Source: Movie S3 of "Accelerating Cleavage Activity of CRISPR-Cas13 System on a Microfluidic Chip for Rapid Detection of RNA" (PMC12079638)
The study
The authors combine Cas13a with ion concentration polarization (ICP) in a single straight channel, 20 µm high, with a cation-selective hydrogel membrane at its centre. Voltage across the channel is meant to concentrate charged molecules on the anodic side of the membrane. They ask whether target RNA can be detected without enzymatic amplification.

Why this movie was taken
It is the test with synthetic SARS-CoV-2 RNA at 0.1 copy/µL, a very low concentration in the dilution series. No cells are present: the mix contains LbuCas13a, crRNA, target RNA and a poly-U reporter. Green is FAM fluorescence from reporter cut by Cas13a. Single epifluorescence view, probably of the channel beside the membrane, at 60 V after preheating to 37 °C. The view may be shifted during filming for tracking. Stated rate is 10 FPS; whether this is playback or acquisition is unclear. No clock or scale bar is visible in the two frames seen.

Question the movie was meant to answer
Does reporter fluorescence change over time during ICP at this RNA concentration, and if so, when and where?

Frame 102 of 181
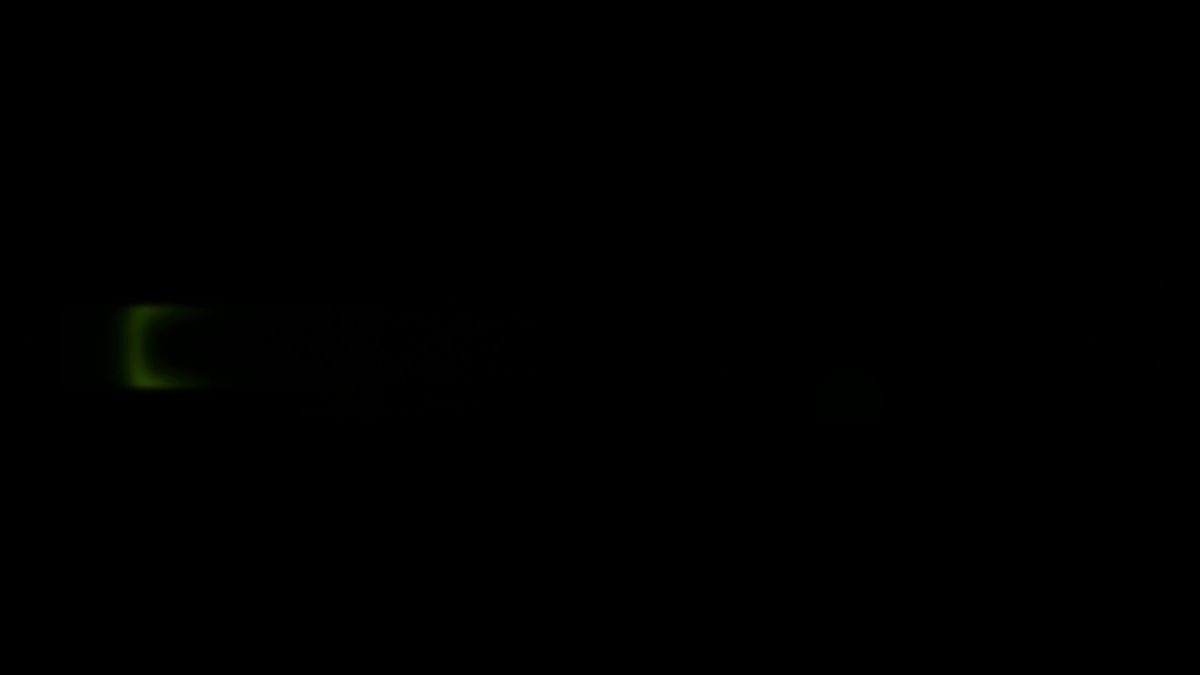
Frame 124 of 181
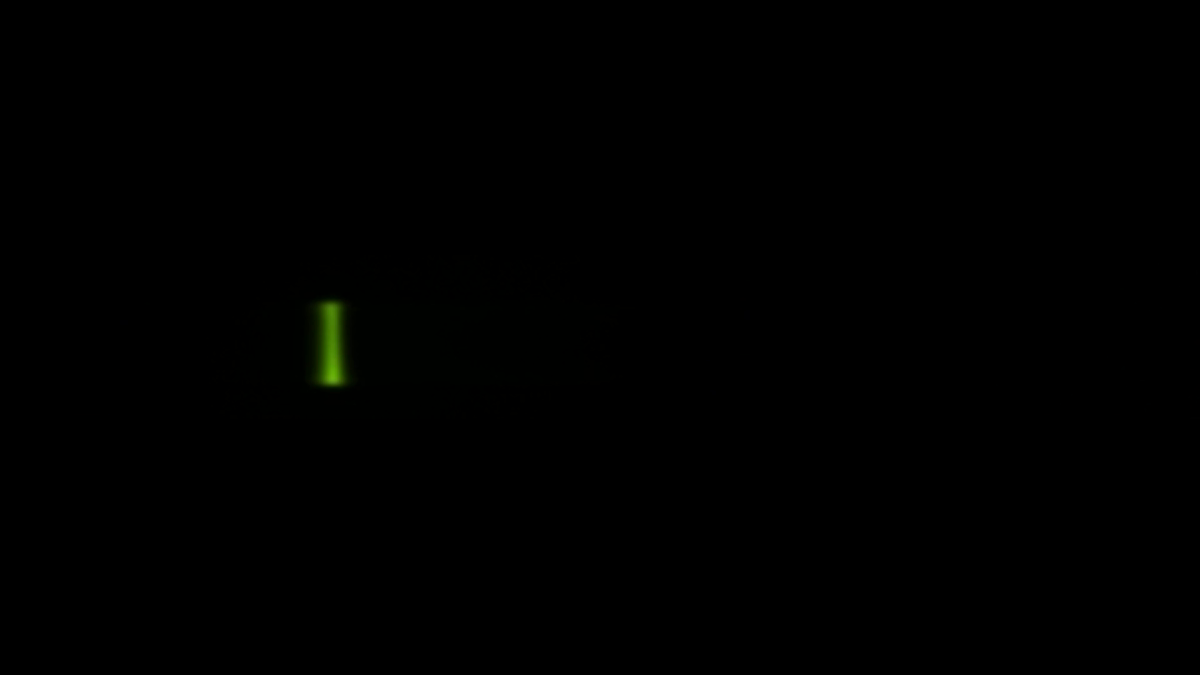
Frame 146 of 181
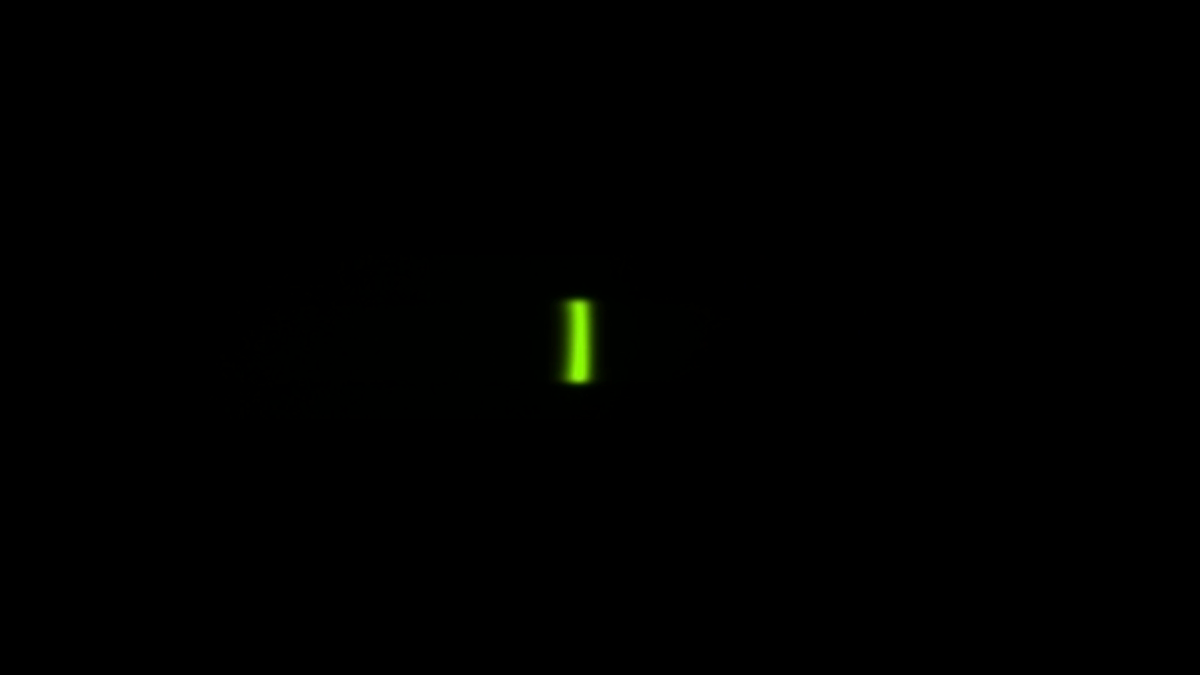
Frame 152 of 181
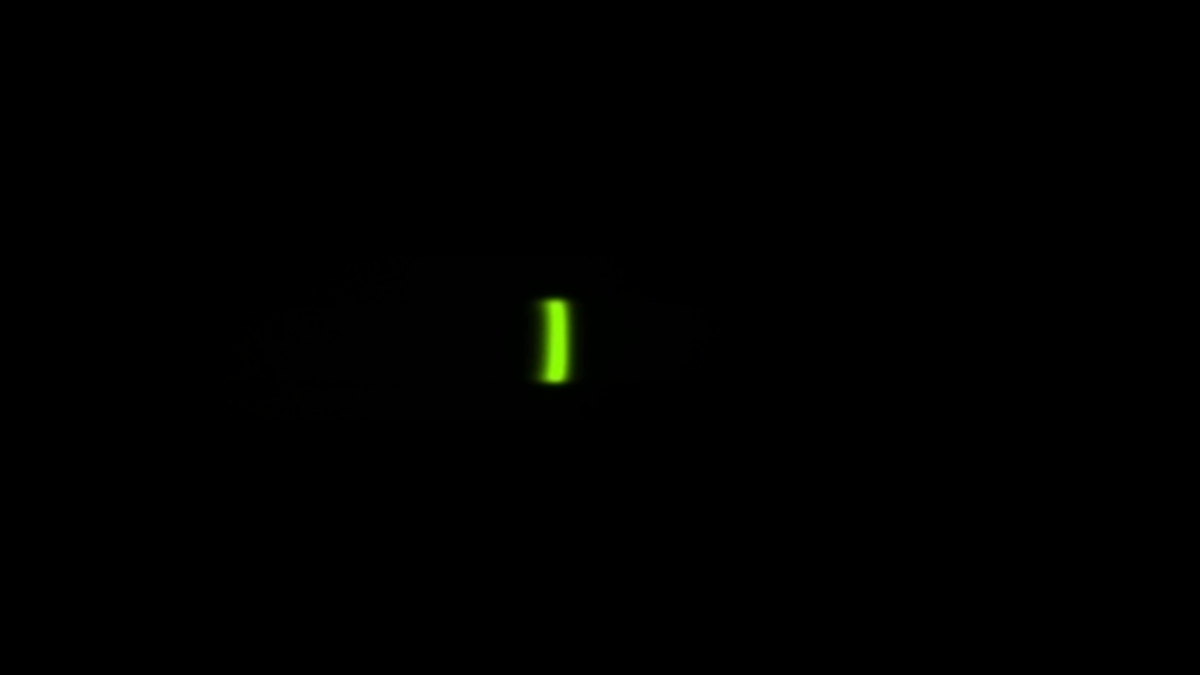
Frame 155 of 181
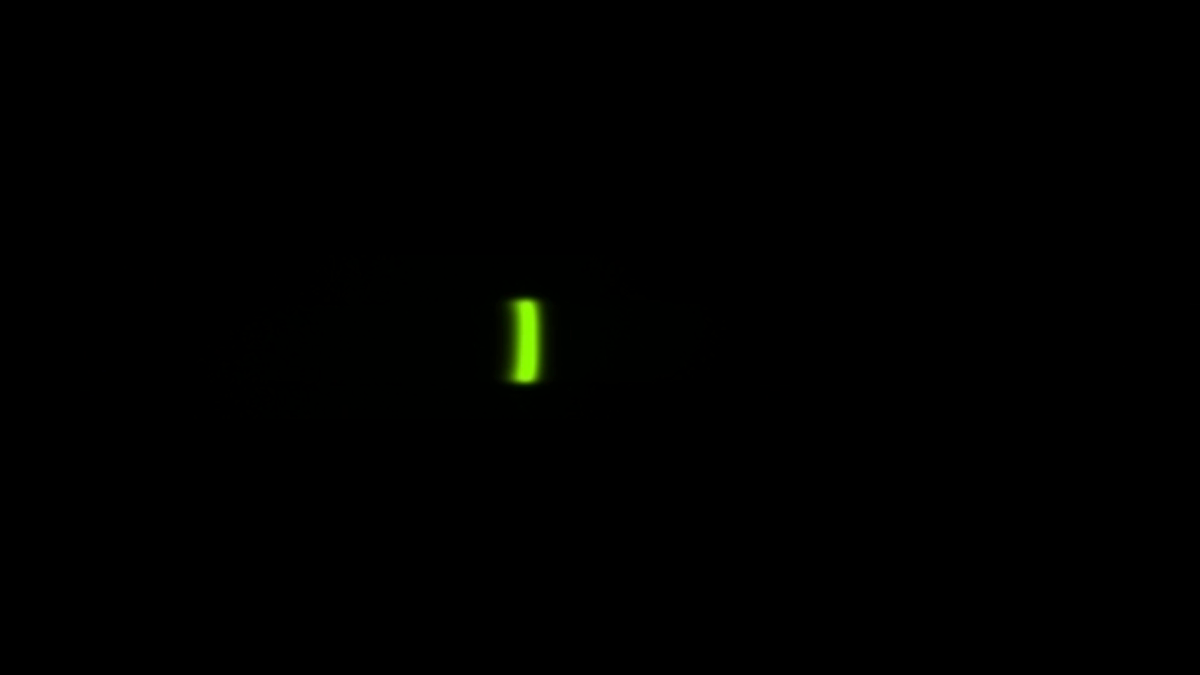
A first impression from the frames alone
The plug changes stacking mode: wall tails trail early, retract, then the wall edges lead. Seen: through frame 104 the wall ends trail far back into the depleted zone. By 114–118 they have mostly retracted, by 123–128 the band is nearly straight, and from about 133 to 173 the wall edges lead slightly. Both bow directions occur at the same field positions (for example frames 69–74 and 164–173), so optical distortion cannot explain the change. Known from other work: slow-migrating species protrude along walls into the depletion zone and mobile ones form plugs (PMC5739909). Inference: the mean mobility of the fluorescent species may have changed, for instance if short FAM fragments replaced intact or protein-associated reporter. Plug shape might then report cleavage independently of brightness. Weaker wall electroosmosis or altered local conductivity could do the same.

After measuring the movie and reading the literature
Glowing band loses its wall tails
A glowing band of reporter in a microchannel starts C-shaped with tails along the walls and later straightens and bows slightly the other way; a no-target control also loses its C shape, so the change is more likely a flow or field effect than a sign of reporter cutting.

What is untested comes first: there is no flow, current, inert-dye or dead-enzyme record and no control movie, so no cause can be shown here.

The band is Cas13 reporter fluorescence held at the edge of a salt-depleted zone that drifts away from a membrane; no cells are involved. The reader's observation is right. In Movie S3 the wall ends trail the core by 14-17 px through frame 103, retract between frames 105 and 121, and later lead by about 2 px, against noise near 0.2 px. The small reversal is already present at frames 130-133, before the core saturates.

The same one-way switch occurs in Movie S2. Movie S1, with a different RNA target, behaves differently: bow goes negative and then returns with growing tails. So the one-way form is seen in 2 of 3 movies.

The suggested meaning, that shape reports cleavage independently of brightness, is not supported. In S2 the tails shrink from 20 to 4 px over frames 51-83 while summed brightness falls. In S1 tails lengthen while the band more than doubles in brightness. In the only negative-control series, Fig. S8A, the band is C-shaped at 60-120 s and nearly straight but still dim at 150 s. That is one run, judged by eye. In favour of cleavage, brightness and bow are strongly anticorrelated late in S3 and S2, but the sign reverses in S1.

Drift speed after removing stage panning is the better correlate: 0.85, 0.67 and 0.97 in S3, S1 and S2. In S1 bow fell with speed before any pan. But speed does not fix shape. At 10-12 px/frame the median bow is -0.7, 2.8 and 1.7 in the three devices; an early slow spell in S3 kept a large positive bow; and S2 shows no relation before its pan. The pan itself overlaps the change in all three movies and, in S2, starts just before it.

A shared cause is plausible: more pressure-driven flow toward the membrane would slow the band and make its centre lag, whereas wall electroosmosis with return flow would drag wall tails. The authors' model contains such a centre-fast flow. Conductivity changes from other accumulating molecules remain possible.

The paper pictures both shapes without comment. PMC5739909 already links wall protrusions to low-mobility molecules and flat plugs to DNA. What remains is one band switching in time: a modest new case of known electrokinetic behaviour.

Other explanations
1. Cleavage changes mean mobility (first reader): about 12%. For: in S3 brightness and bow are strongly anticorrelated during and after the pan (-0.95, -0.90; S2 after pan -0.89). Against: the sign flips in S1 after its pan (+0.99) and in S2 during its pan (+0.46), S2 tails retract before brightening, and the no-target control loses its C. The control has background fluorescence of unknown source, so a minor contribution is not excluded.
2. Other accumulating molecules (Cas13a RNP, RNase inhibitor, buffer ions) change local conductivity, or a slow fluorescent species in the tails is lost: about 20%. For: S3 summed brightness dips 1762 to 1516 over frames 106-112 as tails retract; needs no target; matches the protein/DNA contrast in PMC5739909. Against: nothing measures it.
3. Stage pan disturbing the chip: about 8%. For: the main change or reversal overlaps the pan in 3 of 3 movies, and in S2 retraction begins within about 5-10 frames of pan start. Against: S3 tails unchanged for 15 frames of pan; S1 changes before its pan; no recovery after the pan in S2 or S3.
4. Lens distortion, saturation, noise: excluded for the main change.

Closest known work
Nearest: PMC5739909 (opened; passages). Same: ICP concentrator, 21 x 200 um channel; low-mobility BSA gives oscillating wall protrusions into the depletion zone, 22mer ssDNA gives flat plugs, explained by vortex flow and by trapped molecules distorting field and flow. Differs: two separate species, no single band switching over time, no reversed bow described in passages read. What is left as new: one receding band changing from wall-trailing to slightly wall-leading in time. PMC12079638 (source, opened) pictures it without comment. PMC4721744: opened only by keyword search, no matching passage. PMC8401646 and PMC12596348: seen as search hits, not opened. Six searches returned no report of such a switch, but several results were off-topic and the search covers titles and abstracts only.

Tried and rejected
First mark track locked onto the plug and was discarded; a check re-tracked the mark. S1 speed spikes in a check (frame 37, 76-88) were dot-tracking errors; a check uses a constant 23.2 px/frame pan. S2 has no tracked mark; its pan was assumed equal to the 23 px/frame measured in S1 and S3, and frames after 155 (second pan) were dropped. A single speed threshold for the reversal was tested and rejected: zero crossings at 12.8 (S3), 6.3 and 8.3 (S1), 10.5 px/frame (S2). Brightness as a common predictor was tested and rejected (sign differs). Summed brightness is affected by uneven illumination near the field edge (S3 dip near frame 90). The control's shape was judged by eye, not measured.

